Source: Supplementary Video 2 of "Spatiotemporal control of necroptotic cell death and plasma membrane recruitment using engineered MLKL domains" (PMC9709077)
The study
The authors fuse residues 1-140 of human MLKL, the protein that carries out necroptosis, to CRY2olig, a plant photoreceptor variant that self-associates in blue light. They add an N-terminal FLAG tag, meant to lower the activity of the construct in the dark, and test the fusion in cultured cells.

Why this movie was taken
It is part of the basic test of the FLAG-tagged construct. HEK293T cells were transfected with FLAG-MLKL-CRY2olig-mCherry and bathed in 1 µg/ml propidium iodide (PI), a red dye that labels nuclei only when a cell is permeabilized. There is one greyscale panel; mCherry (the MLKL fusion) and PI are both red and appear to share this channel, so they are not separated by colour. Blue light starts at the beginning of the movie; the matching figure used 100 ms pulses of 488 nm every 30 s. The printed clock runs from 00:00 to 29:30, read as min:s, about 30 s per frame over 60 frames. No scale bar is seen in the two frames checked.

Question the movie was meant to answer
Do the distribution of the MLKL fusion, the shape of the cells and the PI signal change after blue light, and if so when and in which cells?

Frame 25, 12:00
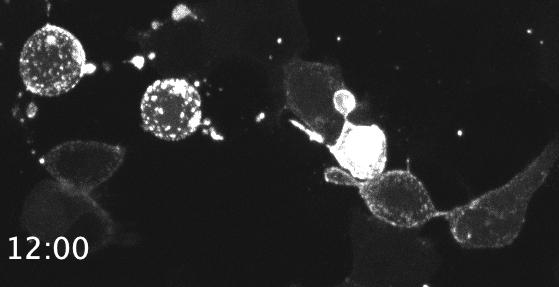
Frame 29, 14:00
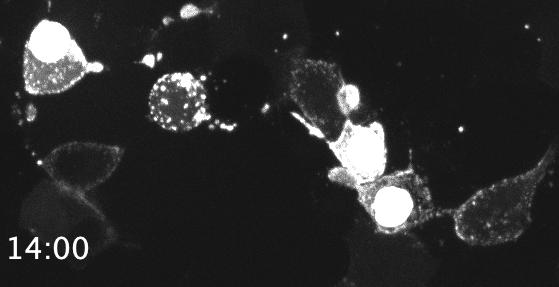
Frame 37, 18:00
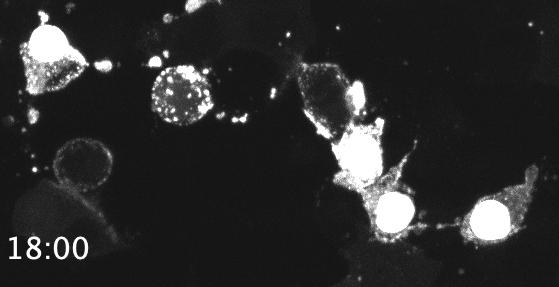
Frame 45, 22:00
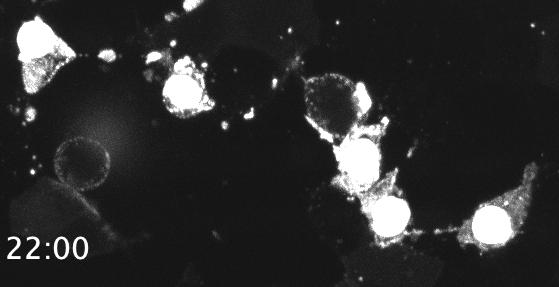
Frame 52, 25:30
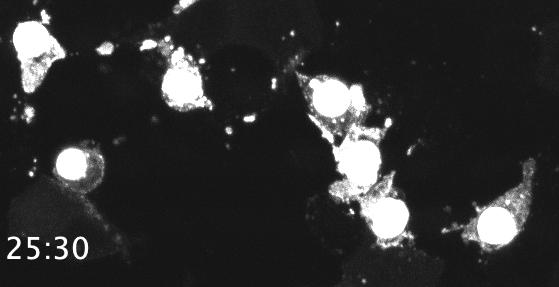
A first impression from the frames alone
A PI-bright plume leaves the cell before the nucleus stains, and is brighter outside than inside. At 22:00 (frame 45) a glowing cloud lies just outside the dim sphere, beside its brightest rim patch. The sphere is still round with a dark nucleus; the nucleus is stained one frame later. The upper left-hand cell shows haze at its upper edge at 13:00, before its nucleus saturates. In the sphere the cloud is clearly brighter than the cytosol it came from, so diluted mCherry fusion does not easily explain it. PI is present only outside, so the signal may form where escaping RNA mixes with dye. That would make the plume an early, local marker of rupture and imply an opening wide enough for large RNA or ribosome-containing material, not just ions and dye. The one-sided release suggests one or a few breaches rather than many evenly spread pores.

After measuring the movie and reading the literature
Dying cells squirt a dye-lit cloud first
In one movie, all seven cells that burst in light-triggered necroptosis gave off a short-lived glowing cloud, one frame before nuclear staining in two of them; in the one cell where it could be measured cleanly the cloud left from one side and was brighter than the cell interior, so it is probably bath dye lighting up on escaping nucleic acid, which remains untested.

A necroptotic cell ends when its plasma membrane fails. This movie, meant to show nuclear propidium iodide (PI) staining, also catches what leaves the cell.

What could not be tested comes first. PI and mCherry share one channel, there is no matched dye-free or RNase control, and no other movie of the paper shows a bright plume (0 of 4 with a usable rupture). The cause of the glow is therefore inferred.

The plume is real. At 22:00 the medium beside the dim sphere rises from 23 to 56 grey levels while its interior stays at 31-32. A frame later the nucleus stains and the cloud fades to 34, then 26. It is brightest against the rim, and the far side stays near baseline, so release is one-sided in this plane. Transient haze marks 7 of 7 deaths and none of 19 control frames. In 2 of 7 it comes one frame before nuclear stain; in 5 of 7 the order is unresolved.

What glows? In the sphere, 1 of 7 cells, the cloud is four to five times further above background than the cytosol and about twice the in-plane light of the cell slice, which does not dim. Diluting a fluorescent protein cannot do that. Bath PI becoming bright on escaping nucleic acid, probably RNA, fits best; the nucleus is still dark. In the upper-left cell haze and interior are about equal, in the second-left the haze is dimmer, and in the right cell the result is only suggestive, so leaking fusion may contribute there. An EGFP rupture without PI gives at most about two levels of halo, though it is not a matched control. Against the reading, three ruptures with Sytox show no plume; that dye had been washed out. Video 7's halo is faint, persistent and surrounds the cell, and mCherry alone could explain it.

The first reader went too far on size: small RNA would light PI, so ribosome-sized openings are not shown. One or a few breaches is reasonable for the sphere, but one plane cannot exclude others.

The source paper already reports the core event: a local breach, then ATP-dependent calcium spikes in neighbours, then nuclear PI. It does not mention the cloud. HMGB1-mCherry was earlier seen to leave before the nuclear dye entered, so the order is known. What appears new, within eight searches of open abstracts, is that bath PI itself can show the rupture from outside. The decisive test is far-red MLKL with PI, with and without RNase, at sub-second rate in 3D.

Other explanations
1. Leaking MLKL-mCherry (about 0.12 for the sphere, perhaps 0.4 as main source in the brighter cells). For: in Video 7 nuclear red falls from 229 to 146 while a halo of +2 to +4 appears, which dilution alone could give. Against: sphere plume is brighter than the cytosol and larger than the cell's in-plane signal, and the rim does not dim. 
2. PI brightened by released protein, lipid or DNA rather than RNA (about 0.15). The dark nucleus at f45 argues against nuclear DNA; protein or lipid is untested. 
3. Out-of-focus light from a bleb or debris (about 0.05). For: smooth blur. Against: it spreads through the field and fades over 1-2 frames, as soluble material does. 
4. Display, compression or splice artefact (<0.02): 7 of 7 death frames, 0 of 19 control frames. 
5. Many spread pores with the plume shaped by flow (about 0.15): in the sphere the far side stays near baseline, but one plane cannot see openings above or below, and Video 7's halo surrounds its cell.

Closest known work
PMC9709077 (source, opened): local breach before nuclear PI, with ATP release. Differs: no PI-bright extracellular cloud reported. 
PMC6203740 (opened, passages), nearest other paper: in necroptosis HMGB1-mCherry leaves before the nucleus is SYTOX positive, in burst (about 7 min) or sustained (about 109 min) mode. Same: release before nuclear dye in single cells. Differs: a tagged protein, no dye-lit plume and no side of release in the passages read. 
LEFT AS NEW: only that bath PI itself can light the released material outside the cell, showing the moment and, in one cell, the side of opening. 
Abstracts only, not opened: PMC10611922 (pyroptotic cells release soluble proteins of any size, organelles stay), PMC6482146 (PI stains extracellular nucleic acid around bacteria), PMC8438606 and PMC11967802 (other optogenetic MLKL tools).

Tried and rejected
Sytox plume in a separate channel, Videos 1 and 4: 0 of 3 ruptures; the dye was washed out per Methods, backgrounds are clipped and sampling is 30 s, so this counts mildly against and does not refute. Video 7 with fixed rings mixed in cell movement; replaced by distance-based rings. First haze detector counted moving debris; replaced by a stricter mask with control frames. Outside-brighter-than-inside was not clear in the upper-left, second-left or right cells. No diffusion coefficient was estimated: no scale bar, unknown opening time. Ribosome-sized cargo rejected as not implied.

